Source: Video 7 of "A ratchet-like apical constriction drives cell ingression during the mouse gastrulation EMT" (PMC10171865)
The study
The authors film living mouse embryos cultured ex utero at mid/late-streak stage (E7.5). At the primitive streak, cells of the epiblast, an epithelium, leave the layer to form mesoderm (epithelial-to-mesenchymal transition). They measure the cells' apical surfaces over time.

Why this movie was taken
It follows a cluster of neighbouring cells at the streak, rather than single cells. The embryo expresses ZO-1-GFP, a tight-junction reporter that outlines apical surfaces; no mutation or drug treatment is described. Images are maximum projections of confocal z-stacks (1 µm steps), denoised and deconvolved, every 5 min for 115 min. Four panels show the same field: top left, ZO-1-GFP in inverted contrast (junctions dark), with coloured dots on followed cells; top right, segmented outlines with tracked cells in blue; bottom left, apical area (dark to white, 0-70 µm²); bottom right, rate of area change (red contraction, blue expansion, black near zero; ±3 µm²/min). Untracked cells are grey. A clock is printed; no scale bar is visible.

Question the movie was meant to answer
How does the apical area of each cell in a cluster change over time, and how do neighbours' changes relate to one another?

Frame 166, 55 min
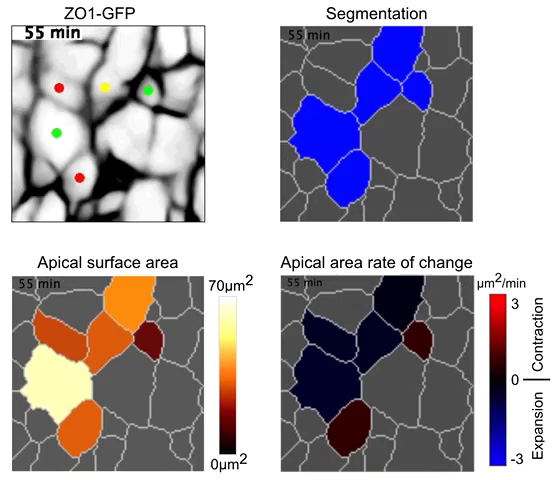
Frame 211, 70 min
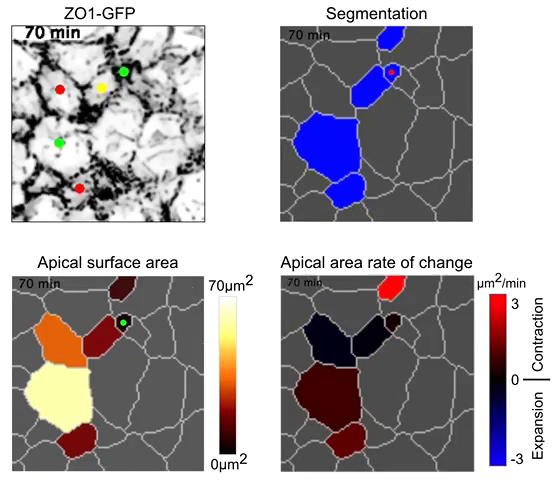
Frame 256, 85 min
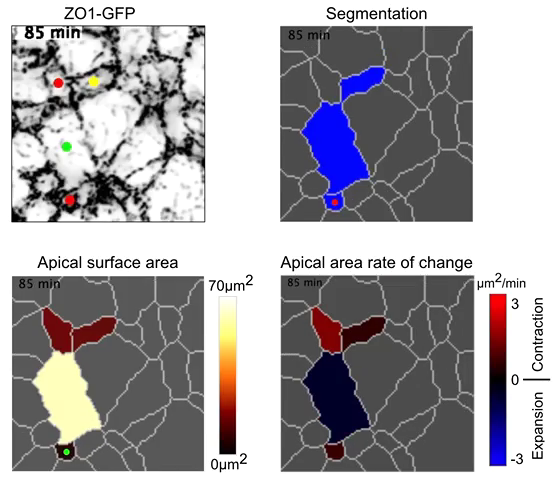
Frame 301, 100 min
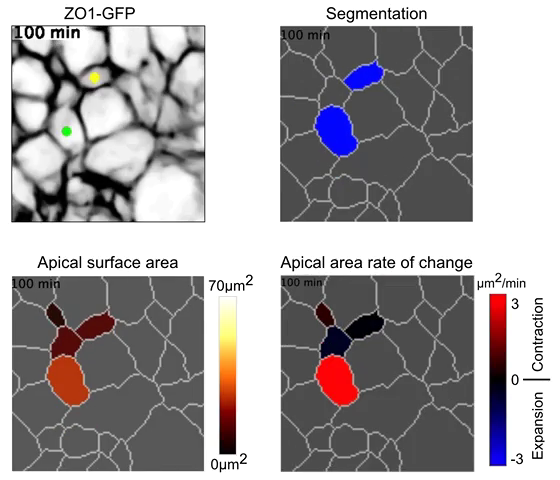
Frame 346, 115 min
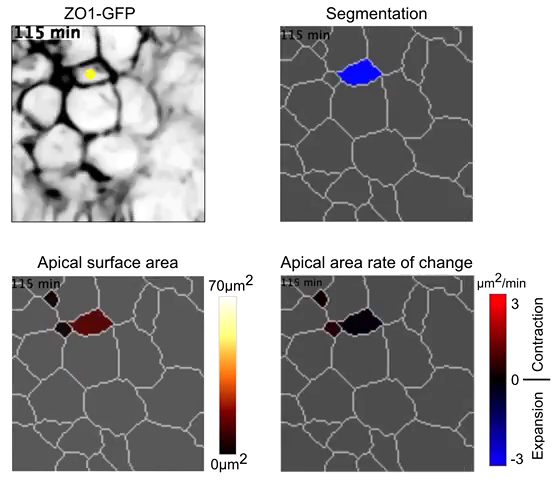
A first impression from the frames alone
A new apex appears beside an already shrinking cell, and both then constrict. The upper-left apex narrows from 75 to 85 min; at 90 its area is split between itself and a new small apex, and its tracking dot disappears. The new apex has a clear ring at 95, grows briefly, then both shrink to about 3 µm². Division is the likeliest reading. Mitotic epiblast cells usually round up apically, yet here the visible parent apex shrinks first, so the division could be non-apical or occur during constriction (inference). A cell inserting from below, or an untracked cell exposed as neighbours move, are alternatives. Fragmented ZO-1 at 85 min hides the decisive step.

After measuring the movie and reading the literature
Small cell surface appears beside a shrinking cell
In one living mouse embryo a small extra cell surface opened beside a shrinking cell and both then shrank almost to nothing; whether it is a daughter cell or a nearly closed surface that re-opened cannot be decided from this movie.

At the mouse primitive streak, epiblast cells shrink their apical surface and leave the layer. In this cluster the first reader noticed a small surface appearing beside an already shrinking cell, and both then closing. That is in the pixels, once, in one embryo. The upper-left cell falls from about 37 to 14 µm² between 75 and 85 min; at 90 it measures 9 µm² and a separate 6 µm² surface lies between it, the upper-middle and the largest cell. The new surface grows to about 11 µm² at 100 and falls to 2.5 at 115, while its neighbour falls to 2.2. A ring with a pale centre is plain in raw ZO-1 at 95, 100 and 105. Both outlines persist at 115 min, so completed ingression is not shown.

The cause is untested. There is no nuclear marker or depth information, 85 min is fragmented, and frames are 5 min apart. Division fits the near-constant summed area and the authors' colouring of both surfaces after dropping the parent's dot. But the upper-middle cell also lost half as much area as the newcomer gained, so conservation does not identify a parent. Re-opening of a nearly closed apex fits a dense ZO-1 body at this vertex from 65 min, about 1 µm from the new centroid by 80, and a rate colour that matches growth from zero (-1.32 shown, -1.22 predicted).

Several measurements weaken that reading. The body's overlap at 90 is circular, since it contains the new outline. The body moved sideways relative to its neighbours, was not compact at 55 or 85, and equally large bodies lie elsewhere in the field. Growth from zero may simply be how the software treats any new cell number. I therefore put re-opening at 38% and division at 37%, in effect a tie; insertion from below, a piece of the upper-middle cell and artefact share the rest. The first reader's "division is the likeliest reading" is neither supported nor excluded.

Other movies do not settle it: 0 of 4 show it, in poor or narrow views. In Video 4 one closed apex leaves a dense spot that does not visibly re-open, which counts mildly against re-opening.

The paper draws the small cell in Figure 2F and Figure 2-figure supplement 2B without comment, and its Discussion suggests that basal division and constriction may cooperate. Shrinking before division is known in neuroepithelium, where mouse mitotic apices are about 41% smaller; the two papers on mitosis at the streak could not be read. What remains is a single undescribed event, likely of a known kind. Original z-stacks with a nuclear marker would decide.

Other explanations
1. Division of the upper-left cell during constriction, about 37% (inferred). For: summed area is kept across 85-90; the new apex takes the corner where the upper-left cell met the largest cell; the authors keep both surfaces coloured and drop the parent's dot, as one might for two daughters; shrinkage before division resembles neuroepithelium (PMC10570144). Against: no rounding or furrow resolved; the apex is 62% smaller 10 min before the split and angular; the new apex grows from zero in the rate panel; the other two neighbours also change; no chromosome marker.
2. Artefact of projection, focus or hand-corrected outlines, about 10%: could shift the onset by one or two frames, but does not explain a ring at 95, 100 and 105.
3. A new cell inserting its apex from below, about 9%: ZO-1 cannot separate this from re-opening.
4. Pinching off from the upper-middle cell, about 6%: it lost 3.1 µm² at 85-90 and a pale sliver lies at its lower-left at 80-90, but it keeps its own complete ring.

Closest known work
PMC10570144 (opened; nearest): mouse and chick neuroepithelium constrict apically in mitosis (mouse mitotic apices 40.7% smaller); in chick, apices constrict in the 30 min before anaphase and re-dilate within 30 min after. Same: apex shrinks before a possible division. Differs: tissue; the followed daughter re-dilates and does not close.
PMC10171865 (opened; source): draws the event, does not comment.
PMC7616279 (opened, passages): says basal mitotic rounding contributes to ingression, citing Mathiah 2020 and Despin-Guitard 2024; neither was found or read, and they may already contain this behaviour.
PMC3704669 (opened, passages): E6.5 epiblast nuclei divide near the apical surface; no apical outlines.
PMC8854694 (abstract only): ASPP2 prevents the most apical daughter from delaminating apically.
PMC10247533 (abstract only): axial mesoderm rosettes intercalate into the mouse surface epithelium.
Left as new: one drawn but undescribed pair of small apices closing together at the streak, cause unknown. No paper on re-opening of a closing apex at the mouse streak appeared in 2 searches.

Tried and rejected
Area conservation as proof of division: rejected, because the upper-middle cell shrank too. Match of the dense body at 90 min to the new apex: discounted as circular, because the body includes the apex outline. The dense body as a special feature: weakened, because bodies as large or larger lie elsewhere in the field. First overlays of outlines on raw ZO-1 were misaligned; redone by cross-correlation. A first colour segmentation merged cells and was discarded. Tracing the body to the central magenta cell that closed about 40 min (last near (76,67)): dark material lies nearby at 45-50 (84,72; 81,80), but no compact body is resolved at 55, so identity is not claimed. Dots and colours as lineage evidence: the authors' intent is not stated.

